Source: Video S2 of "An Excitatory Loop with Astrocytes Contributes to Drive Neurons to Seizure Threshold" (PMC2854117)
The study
The authors image calcium and record electrical activity in rodent brain tissue, mainly rat entorhinal cortex slices, to test whether astrocytes (a type of glial cell) have any part in seizure-like (ictal) and brief interictal discharges of neurons.

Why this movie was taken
It tests a drug stimulus aimed at astrocytes. The slice (rats 14-18 days old) is perfused with picrotoxin, a GABA-A receptor blocker, in magnesium-free solution, which makes neurons prone to epileptiform discharges, including spontaneous ones. TFLLR, a peptide agonist of the PAR-1 thrombin receptor, is applied locally; the moment and site of application are not marked in the frames shown. Cells, both neurons and astrocytes, are loaded with the calcium dye Oregon Green BAPTA-1, brighter when calcium rises, and shown in pseudocolour (apparently blue low, green to yellow higher). Orange arrowheads, in the first frame, mark astrocytes. Single confocal field, one frame per second; the clock runs from 0:00 to 2:35 (read as min:s). No scale bar is visible.

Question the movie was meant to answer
Does calcium change in astrocytes and in neurons around a local TFLLR application, and if so, in which cells, when, and how synchronously?

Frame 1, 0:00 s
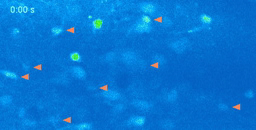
This slice of young rat cortex holds two cell networks that listen to each other. Neurons fire and release glutamate, while GABAergic interneurons normally keep local excitation from spreading. Here picrotoxin blocks GABA-A receptors, and removing magnesium relieves the block of NMDA receptors, so the network is primed to discharge together. In neurons, Oregon Green mainly reports calcium entering through voltage-gated and NMDA channels during firing. Astrocytes do not fire; their calcium rises mostly by Gq-coupled, IP3-driven release from internal stores, the pathway PAR-1 engages. TFLLR should therefore raise astrocytic calcium, and the test is whether neurons respond too, perhaps through transmitter released by astrocytes such as glutamate.

At this moment the network looks quiet. The larger, oval somata, probably neurons, are uniformly dim, with no sign of the shared calcium rise expected from an ictal discharge. Of the eight marked astrocytes, several barely exceed the neuropil, while a few are moderately bright, including one lying against a larger soma. Two small, round, unmarked cells are much brighter; they could be calcium-loaded, damaged or simply rich in dye. Because a single-wavelength dye mixes loading with calcium, only changes from this baseline will reveal activity.

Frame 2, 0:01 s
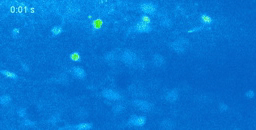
Both networks stay at rest over this second: neither the neurons nor the astrocytes marked in the first frame change their calcium by more than the flicker of the recording. The larger, probably neuronal somata remain dim and do not brighten together, so no ictal-type discharge has begun, although the slice is disinhibited and its NMDA receptors are unblocked. A discharge that recruited these cells should show up even at one frame per second, because somatic calcium usually takes a second or more to clear after a burst; isolated spikes could still go unseen.

The astrocytes show no sign yet of a PAR-1 response. Store release through IP3 typically builds over seconds, so a single quiet second cannot tell whether TFLLR has arrived. The two small bright cells also hold steady, which fits a standing dye or calcium load better than a transient caught at its peak.

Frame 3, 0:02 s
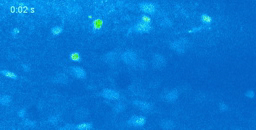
Neurons and astrocytes both remain at baseline for another second. No soma, of either cell type, changes its Oregon Green signal beyond the frame-to-frame flicker, and even the cells that differ most between the two moments only reshuffle their grain without gaining or losing overall brightness.

The larger, probably neuronal somata stay dim together, so the disinhibited network is still between discharges. Being primed is evidently not the same as firing: with GABA-A inhibition blocked, a discharge probably still needs enough neurons to fire within a short window to recruit the rest, and nothing here shows that threshold being reached. The astrocytes likewise show no rise in soma or visible process, so either TFLLR has not reached them or PAR-1 signalling has not yet released enough stored calcium to detect. The main value of these seconds is a steady baseline against which a later rise can be judged.

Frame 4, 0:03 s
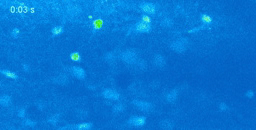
Neurons and astrocytes stay at resting calcium for a third second. The small cells that differ most between the two moments keep the same overall Oregon Green signal and show only rearranged grain, and the larger, probably neuronal somata remain dim, with no shared rise.

Resting calcium is an actively held state: pumps in the plasma membrane and in the endoplasmic reticulum, together with sodium-calcium exchange, probably balance the slow leak into each cytosol. A discharge or a PAR-1 response would have to outpace that clearance to become visible, and neither does so here. The two brightest round cells also hold their level, which further favours a standing load over a transient, though a high but stable calcium level cannot be excluded. Three quiet seconds are still too few to say how often this network discharges spontaneously, so any later neuronal rise will need its timing compared with that of the astrocytes.

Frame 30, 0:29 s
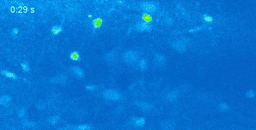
Astrocytes are now releasing calcium while the neurons stay quiet. All the first responders are cells marked as astrocytes. One beside the dim central somata and a small one toward the left begin to rise at 0:28, followed at 0:29 by the one lying against a larger soma, which jumps well above its resting Oregon Green level, and by a thin, elongated one. Onsets spread over a second or two, as expected if each cell crosses its own threshold for IP3-driven release.

Before this, both networks were at rest for some 25 s. At 0:26 the tissue itself moved: cells along the upper edge shifted upward, one near the lower edge downward and those at the right outward, and several round somata dimmed as they left focus. Such a sudden outward push is what a pressure puff from a pipette would produce, so this is probably the TFLLR application, with the first calcium rises about two seconds later. That delay suits PAR-1 acting through Gq and IP3, though a mechanical response to the push, or spontaneous activity, cannot be excluded. The larger, probably neuronal somata show no shared rise, so these astrocytes are not following an ictal discharge.

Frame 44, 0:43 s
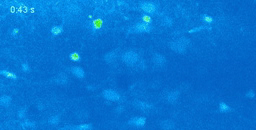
The astrocyte response has now passed through every marked astrocyte and is fading, with the neurons still silent. After the first four, the upper-left astrocyte fired strongly from 0:30 to 0:37, lighting up a process as well as its soma; the lower-right one rose at 0:31; the elongated one at the left edge followed from 0:33 to 0:40; and the one near the bottom left was last, at 0:37 to 0:41. Onsets in eight cells therefore spread over about nine seconds, with peaks lasting from about two to more than ten seconds. That fits separate IP3-driven release in each cell, switched off as IP3 receptors inactivate and pumps clear the cytosol.

The thin and central cells had sunk into the neuropil by about 0:35, and most of the others are near rest by 0:43, but the lower-right astrocyte stays raised. The late onsets could reflect TFLLR diffusing outward, slower IP3 build-up, or signalling between neighbours through ATP or gap junctions.

The probable neurons show no shared rise in any second of this interval. Astrocytic calcium in the whole marked group can thus rise and largely recover without an immediate discharge, although any transmitter they released could still be raising neuronal excitability below threshold.

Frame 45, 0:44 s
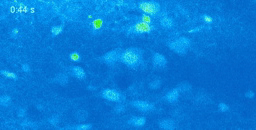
The neurons now discharge together. Between 0:43 and 0:44 the larger somata, dim until now, raise their calcium within a single frame: most strongly the two beside the marked astrocyte near the upper edge, then the central group and, more weakly, several below and to the right, one of which had been nearly lost in the neuropil. The neuropil around the upper pair also brightens, probably from calcium entering active dendrites and axons. Such breadth and speed fit recurrent glutamatergic excitation, unchecked by GABA-A receptors, driving spikes and opening voltage-gated and NMDA channels. Any spread between cells took less than a second and is unresolved.

Most marked astrocytes do not join in this second; the lower-right one even dims, so a general brightness shift is unlikely. The one wedged between the upper neurons does brighten, but light from those neurons may contribute.

Astrocytic calcium began to rise about 16 s before this discharge and had reached all the marked astrocytes by 0:37. That order permits astrocytes to have lowered the threshold, perhaps through glutamate, but a spontaneous discharge remains possible. In this group's recording of a spontaneous discharge without TFLLR, neurons led and most marked astrocytes followed within one to two seconds, with no group rise beforehand, so the astrocytic lead here is probably due to the stimulus. Only its duration will separate ictal from interictal.

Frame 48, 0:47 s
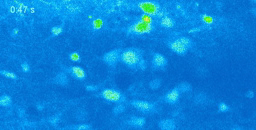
The neurons keep their calcium high instead of relaxing, and small cells, probably astrocytes, now follow them. The larger somata gain most of their further rise by 0:45, then hold a plateau through 0:47. A single brief burst would probably be decaying by now, so the plateau suggests continued firing that matches clearance. This favours an ictal-type discharge, although slow calcium clearance leaves a prolonged interictal burst possible.

The small cells rise mainly at 0:46 to 0:47. The astrocyte wedged between the upper neurons climbs past them after they level off, so stray light from those neurons is unlikely to explain it, and another at the upper right brightens strongly. The lower-right responder recovers, and the thin cell and the one beside the central somata return weakly at 0:47. This lag of about two seconds fits neuronal glutamate, perhaps with ATP, driving Gq-coupled receptors and IP3 release, though lingering TFLLR could contribute. Astrocytes thus rise both before and after discharge onset, as two-way signalling would predict but timing alone cannot prove.

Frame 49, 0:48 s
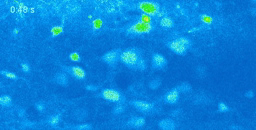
Astrocytes continue to join the discharge one at a time while the neurons sustain it, and those joining now are doing so for the second time. The upper-left astrocyte, which had fired at 0:30 to 0:37 and returned to rest, goes from modest to strong Oregon Green signal within this second, and its upward process becomes visible again, so its calcium rise probably extends beyond the soma. The one near the bottom left, which had peaked at about 0:40, rises again too and exceeds its first peak. Their stores therefore refilled, or were never emptied, within about eight to eleven seconds. The astrocyte wedged between the upper neurons and the unmarked cell at the upper right, which rose earlier in the discharge, have stopped climbing and stay near their peaks.

The larger, probably neuronal somata hold their plateau about four seconds after onset, which strengthens the case for prolonged firing, although slow clearance still cannot be excluded. Neurons rose together within one frame, whereas astrocytes are recruited over several seconds. That contrast fits fast synaptic coupling in one network and, in the other, cell-by-cell IP3 build-up to a release threshold, probably driven by neuronal glutamate, with lingering TFLLR still possible.

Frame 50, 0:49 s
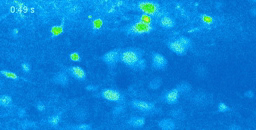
Recruitment by the discharge now reaches the elongated astrocyte at the left edge, about five seconds after the neurons began to fire. Its Oregon Green signal climbs clearly within this second along the length of the cell body, and a thin process on its inner side becomes slightly easier to follow, so calcium may be rising there too. The nearby somata barely change, so the rise belongs to this cell. It is one of the marked astrocytes, and it was also among the last to respond before the discharge, from 0:33 to 0:40. Its late entry on both occasions suggests a high threshold or a slow IP3 build-up, or simply a place far from both the puff and the most active neurons; having fired recently, it may also have been partly refractory.

The upper-left astrocyte is still climbing, and those that responded earlier hold near their peaks. The larger, probably neuronal somata also stay elevated without a new shared step, so continued firing remains likely and could keep supplying glutamate to the astrocytes.

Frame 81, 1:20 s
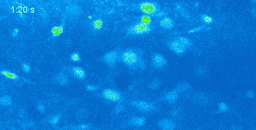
The neurons are now firing in repeated synchronous bursts, rather than holding the steady plateau seen at 0:49. The plateau sagged from about 0:55, and from 1:04 it broke into shared jumps every two to three seconds, each followed by a fall that deepened as the series went on. The latest lifts the upper pair, the central group and the upper neuropil at 1:19 and has sunk again by 1:20. The upper-left and left-edge astrocytes do not follow these swings, so a brightness or focus shift is unlikely. The pattern resembles the tonic-to-clonic course of an ictal discharge, in which potassium and calcium-activated potassium currents, with synaptic depression, probably end each burst before recurrent excitation restarts it. In the same slice model, events lasting tens of seconds with a late, highly synchronous pattern are classed as ictal, and those under 3 s as interictal (PMC4047964). One frame per second may still disguise the true rhythm.

Participation has become uneven: a lower-right soma stays well below its 0:49 level even at 1:19, yet still steps up with each burst, so it remains in the network. The wedged and upper-right cells have partly declined, while the upper-left and left-edge astrocytes remain high, which fits slow IP3 signalling that smooths over individual bursts.

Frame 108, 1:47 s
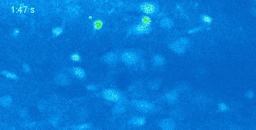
The discharge is slowing but not over, and the neurons are between two bursts. Shared jumps continued after 1:20, every two to three seconds until 1:27 and then only every four to six seconds, the latest at 1:42. From 1:44 to 1:47 the upper pair and central group drift down as residual calcium is cleared, to levels lower than at 1:20. Growing gaps fit a refractory process that takes longer to recover each time, such as potassium currents, sodium-pump hyperpolarisation, synaptic depression or adenosine. At 1:47 several lower somata already edge up while the upper pair stays low, probably the start of the next burst; since a scanned image records its lower rows last, this offset need not mean that the burst begins there.

The astrocytes are recovering although the neurons still fire. The upper-left and left-edge astrocytes have lost most of their peak, the wedged one has declined further and the lower-right one sinks slowly; the unmarked upper-right cell had further brief rises around 1:26 and 1:39 before falling. Widely spaced bursts probably release too little glutamate to sustain IP3 signalling, although store depletion or receptor desensitisation could contribute. One bright round cell is slightly brighter than at 1:20, which argues against general bleaching.

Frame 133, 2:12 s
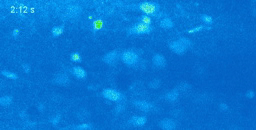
The neurons have kept discharging together while the astrocytes recover, so the two networks have come apart. Seven more shared bursts came at 1:48, 1:52, 1:55, 1:58, 2:02, 2:05 and 2:08, three to four seconds apart. The upper pair and central somata jump within a second at 2:08 and then decline through 2:12, most clearly in the central group, as pumps and exchangers clear the calcium. The elongated lower soma and the dim lower-right one also step up with these bursts, though weakly, so the whole group still takes part. This regular series fits the late, highly synchronous stage of an ictal discharge, by 2:08 about 84 s after onset. Whether the quiet since then is an ending or another gap cannot yet be told.

The wedged and upper-right cells have fallen to near or below their starting levels, and the lower-right astrocyte, the slowest to recover, reaches rest by about 2:12. None of them shows a sustained rise with the bursts. Short bursts separated by seconds probably release too little glutamate to restart IP3-driven release, though desensitised receptors or depleted stores could also explain it. A thin process beside the upper-right cell looks brighter at 2:12, but a slight focus change is possible; the thin marked astrocyte stays at rest.

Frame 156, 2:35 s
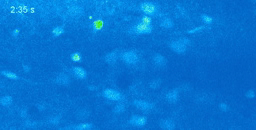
The neurons have stopped discharging, and one astrocyte has fired alone. No shared jump occurs in any second from 2:12 to 2:35, a silence several times longer than the gaps between the last bursts, so the burst at 2:08 probably ended the discharge. The central somata settle close to their starting levels and hold there, while the upper pair declines only slowly and stays above where it began, so calcium clearance is incomplete or resting excitability is still raised. The network remains disinhibited and could fire again.

At 2:13, about five seconds after the last burst, the small marked astrocyte toward the left rises abruptly to a peak like its earlier ones, then returns to rest by about 2:18. Neither the other astrocytes nor the neurons respond with it. This is probably spontaneous or delayed store release, and it shows that stores and release machinery still work in this cell and that one astrocyte firing alone does not start a discharge at this stage. The wedged and upper-right cells change little.

Across the movie, all the marked astrocytes responded first, cell by cell, soon after a push on the tissue that probably marks the TFLLR puff; neurons discharged together about 16 s after the first of them, and the astrocytes then responded again within seconds. That order fits a two-way loop, but without a block of astrocytic calcium it cannot show that astrocytes triggered the discharge.

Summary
Neurons excite one another quickly through glutamate synapses, here without GABA-A inhibition or magnesium block of NMDA receptors. Astrocytes signal more slowly, mainly by IP3-driven store release, which PAR-1 can engage. Both networks were quiet until 0:26, when the tissue was pushed outward, probably by the TFLLR puff. From 0:28 to 0:37 all eight marked astrocytes raised calcium one after another while neurons stayed dim; most had recovered by 0:43. At 0:44 the probable neurons discharged together within one frame and held a plateau. The marked astrocytes responded again, one by one, from about 0:44 to 0:49, probably to neuronal glutamate. From 1:04 the neurons fired in synchronous bursts, first every two to three seconds and after 1:27 every three to six, until 2:08. This discharge of about 84 s is ictal by the criteria used for this slice model (PMC4047964). Astrocytes recovered at individual rates while the bursts continued. One small astrocyte fired alone at 2:13 to 2:18, and the neurons stayed silent to 2:35.

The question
Calcium changes in both cell types, and the movie shows clearly which cells respond, when and how synchronously. Astrocytes rise first, with onsets staggered over about nine seconds (0:28 to 0:37). Neurons rise about 16 s after the first astrocyte, synchronously at one-second resolution (0:43 to 0:44). A second, asynchronous astrocytic response follows within about five seconds. In the same study's movie of a spontaneous discharge, without TFLLR, most marked astrocytes rose only one to two seconds after neurons, so the early group response here is probably due to TFLLR, or to the push itself. The puff time is inferred from the tissue movement, not marked. The order permits astrocytes to promote the discharge but does not prove it: the slice also discharges spontaneously, no vehicle puff is shown, and PAR-1 can also raise calcium in some neurons (shown in dentate gyrus, PMC3170262).

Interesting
1. The same astrocytes answered both stimuli. Every marked astrocyte responded before and again after discharge onset, and those late the first time tended to be late the second (rank correlation about 0.6, only eight cells). The unmarked upper-right cell rose clearly only with the discharge. I am sure of the double response but not of the shared order, which could reflect position, recent firing or each cell's IP3 threshold. Repeated puffs at several sites, then mGluR5 or P2Y blockers, would test this.

2. Astrocytes stopped following the neurons before the neurons stopped firing. As bursts became sparser after 1:27, the marked astrocytes fell toward rest, and seven bursts from 1:48 to 2:08 revived none of them lastingly. The spontaneous discharge without TFLLR ended similarly. Too little glutamate per burst, receptor desensitisation or store depletion could explain it. My confidence in the pattern is high; a fresh agonist puff late in the discharge would separate these causes.

3. One of the two bright round cells is not simply a standing dye load. It brightened slowly from 0:44 to about 1:00, then fell below its starting level by 1:20, while the other dimmed and partly recovered. Slow calcium entry during the seizure, or swelling that moved the cells through focus, could do this. My confidence is low; a calcium-insensitive reference dye would tell.

